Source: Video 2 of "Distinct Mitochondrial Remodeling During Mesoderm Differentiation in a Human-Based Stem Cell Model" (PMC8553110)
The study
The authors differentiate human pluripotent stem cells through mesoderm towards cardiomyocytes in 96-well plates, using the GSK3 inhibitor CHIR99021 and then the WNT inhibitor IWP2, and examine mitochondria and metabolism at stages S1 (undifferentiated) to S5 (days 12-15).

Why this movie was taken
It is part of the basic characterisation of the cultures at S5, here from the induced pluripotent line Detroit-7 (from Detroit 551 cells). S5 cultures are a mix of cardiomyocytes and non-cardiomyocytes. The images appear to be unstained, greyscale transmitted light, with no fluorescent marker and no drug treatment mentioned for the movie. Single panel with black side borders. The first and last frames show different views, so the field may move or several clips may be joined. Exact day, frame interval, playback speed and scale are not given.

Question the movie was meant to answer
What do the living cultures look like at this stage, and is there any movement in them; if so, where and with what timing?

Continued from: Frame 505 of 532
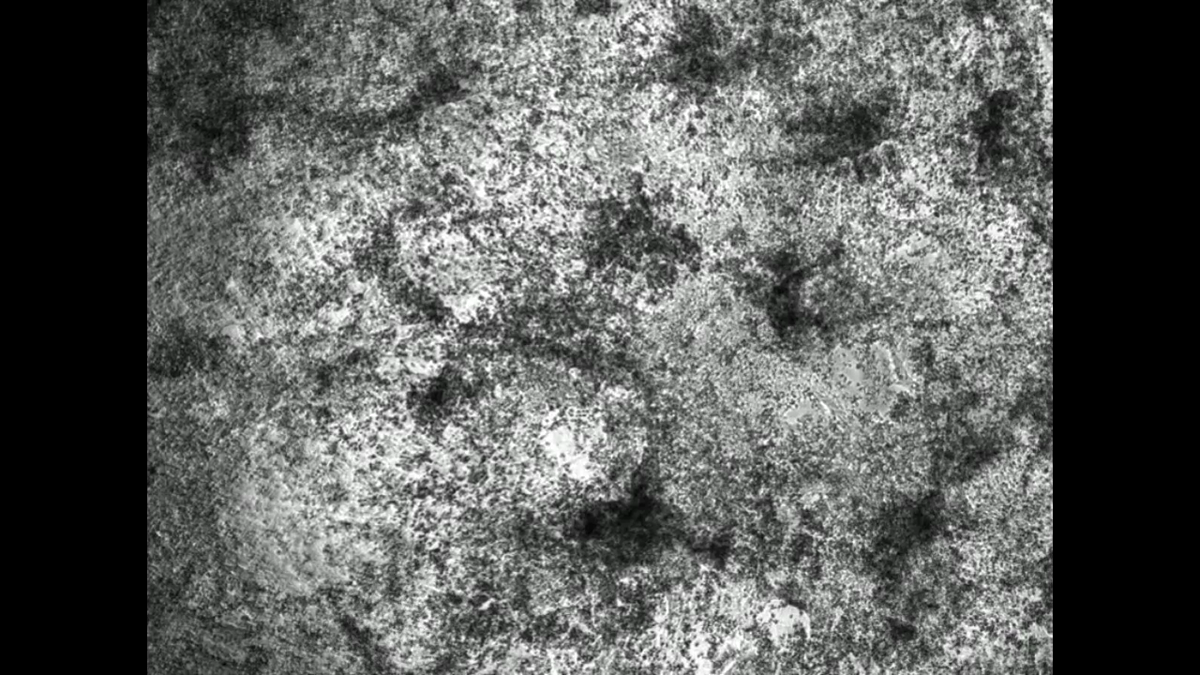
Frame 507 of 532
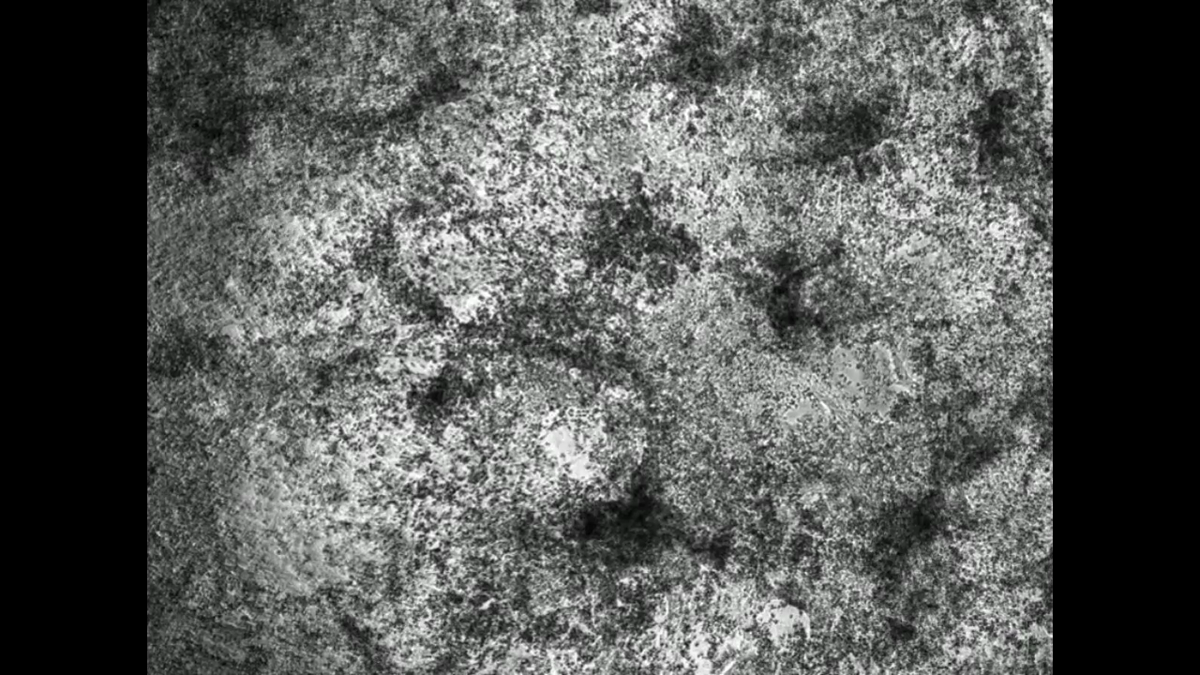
The region beside the star-shaped cluster now lets go, while the contraction moves on to the tissue beyond it and to the smoother shaded region on the far side of the C-shaped condensation. These parts shift by 0.1 to 0.2% of the width of the view in different directions, and the C-shaped condensation and the dense cluster closest to it stay in place. The same pattern, in the same direction and of nearly the same size, appeared at frame 478, so this is a repeated step of one beat and not random change in the grain.

Release after a pull is what calcium removal and sarcomere relaxation would give, helped by elastic recoil of stretched neighbours. The handover from one region to the next probably reflects excitation spreading through coupled cells. The single step is set by the arrival of a new camera picture, so it does not measure how fast the cells relax.

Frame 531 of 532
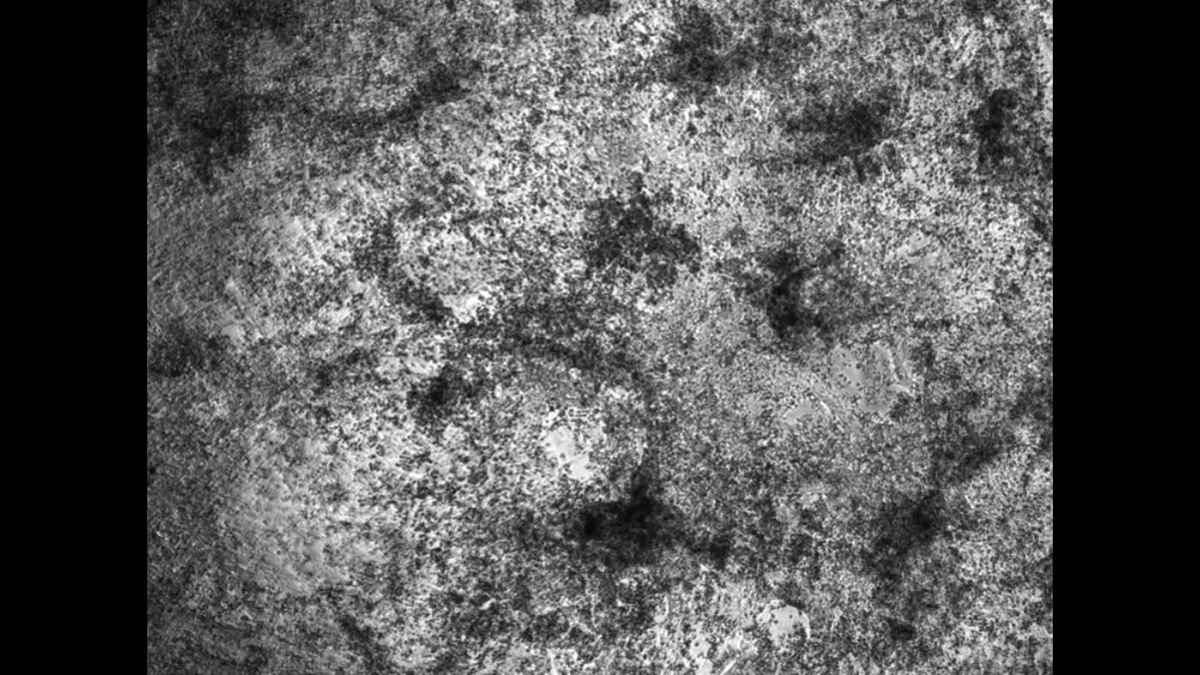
The third sheet ends the recording still beating. The tissue beside the star-shaped cluster draws together again near frame 516 and is releasing four frames later, the tissue beyond it follows near frames 520 to 525, and the tissue beside the largest cluster tightens once more near frame 528. Those intervals are about 14 to 16 frames, close to the pace of the other two sheets, though only three or four beats are seen here. The C-shaped condensation and the nearest dense cluster again hardly move.

The recording thus shows spontaneous, regional and rhythmic contraction in all three sheets, with the strongest movement here in paler tissue rather than in the most compact condensations. Cells that sit still may be non-cardiomyocytes, or cardiomyocytes held too firmly to shorten. A calcium or sarcomere marker could separate contracting cells from those being pulled. The slight loss of contrast spans the whole field and does not follow any one group of cells.

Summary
Heart-muscle differentiation leaves cardiomyocytes mixed with other cells. Each contraction depends on calcium release, sarcomere shortening and calcium removal, while gap junctions can coordinate neighbours and the tissue transmits force. The movie contains no marker for any of these steps; it shows only tissue form and displacement.

Three crowded sheets appear, probably in separate wells, and all three beat. The movements are tiny, at most about 0.2 to 0.35% of the width of the view, and easily missed by eye. In the first sheet (frames 1 to about 231), waves of contraction pass from the side away from the bare gap toward it about every 16 frames. At frame 28 everything shifts together without rebounding, so plate movement or a join is likelier than contraction there. Around frame 241 the view crosses a well wall. The second sheet (about 245 to 452) has branched ridges and a sparse border, and its waves run toward the sparse side about every 16 to 17 frames. The third (473 to 532) has compact condensations and small pale patches, and its regions contract in sequence about every 14 to 16 frames. At 25 to 30 frames per second the recording would last about 18 to 21 seconds and all three sheets would beat at roughly 90 to 120 per minute, but true timing is unknown.

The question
The cultures are dense, uneven sheets with condensations and sparsely covered places (frames 1, 265, 531), and they do move. The motion is local, rhythmic and ordered in space, while loose bodies on sparse substrate stay almost still. In the first sheet the central patch and the layer next to it move most (35 to 231). In the second, the tissue between the ridges shortens first and the sparse side later (251 to 451). In the third, the tissue beside the star-shaped cluster moves most (473 to 532). The large movements, at frame 28 and around frames 232 to 245 and 453 to 473, carry the whole view and are not cellular. New camera pictures arrive only every three to six frames, and are held longer early on, so stillness before frame 28 means little, twitch shape is not resolved, and the third sheet's rhythm rests on few beats. Beating supports working cardiomyocytes, but does not show which moving cells contract and which are pulled.

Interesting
1. A wave needs nearly a whole beat interval to cross the first sheet (frames 35 to 231), and most of one in the second. If the wells are standard ones about 6.4 mm wide, the curve of the wall makes the view about 2.3 mm across and the wave only about 4 mm per second. Older, paced human cardiomyocyte sheets conducted at about 0.2 m per second [PMC7511828]. Poor coupling among immature and non-cardiac cells could slow it; so could excitation circling and re-entering tissue, as arises spontaneously in rings of such cells [PMC7070090]. I am confident of the order and lag, not of speed or cause. Fast voltage or calcium imaging of whole wells, with and without a gap-junction blocker, would decide.

2. The densest tissue is not the main mover. In the third sheet the C-shaped condensation and the cluster nearest it hardly move while paler tissue beside them does (frames 473 to 532). They may be non-contractile or tightly anchored. Mapping motion and then staining the same field for cardiac troponin T and non-cardiomyocyte markers would link movement to fate.

3. The first two sheets end at sharp margins beside sparse substrate (frames 1, 265). Repeated contraction, steady tension or weak adhesion may have peeled cells away, or they never filled in. The gaps are clear; their cause is uncertain. Daily imaging through differentiation, with and without myosin inhibition or stronger matrix coating, would test this.

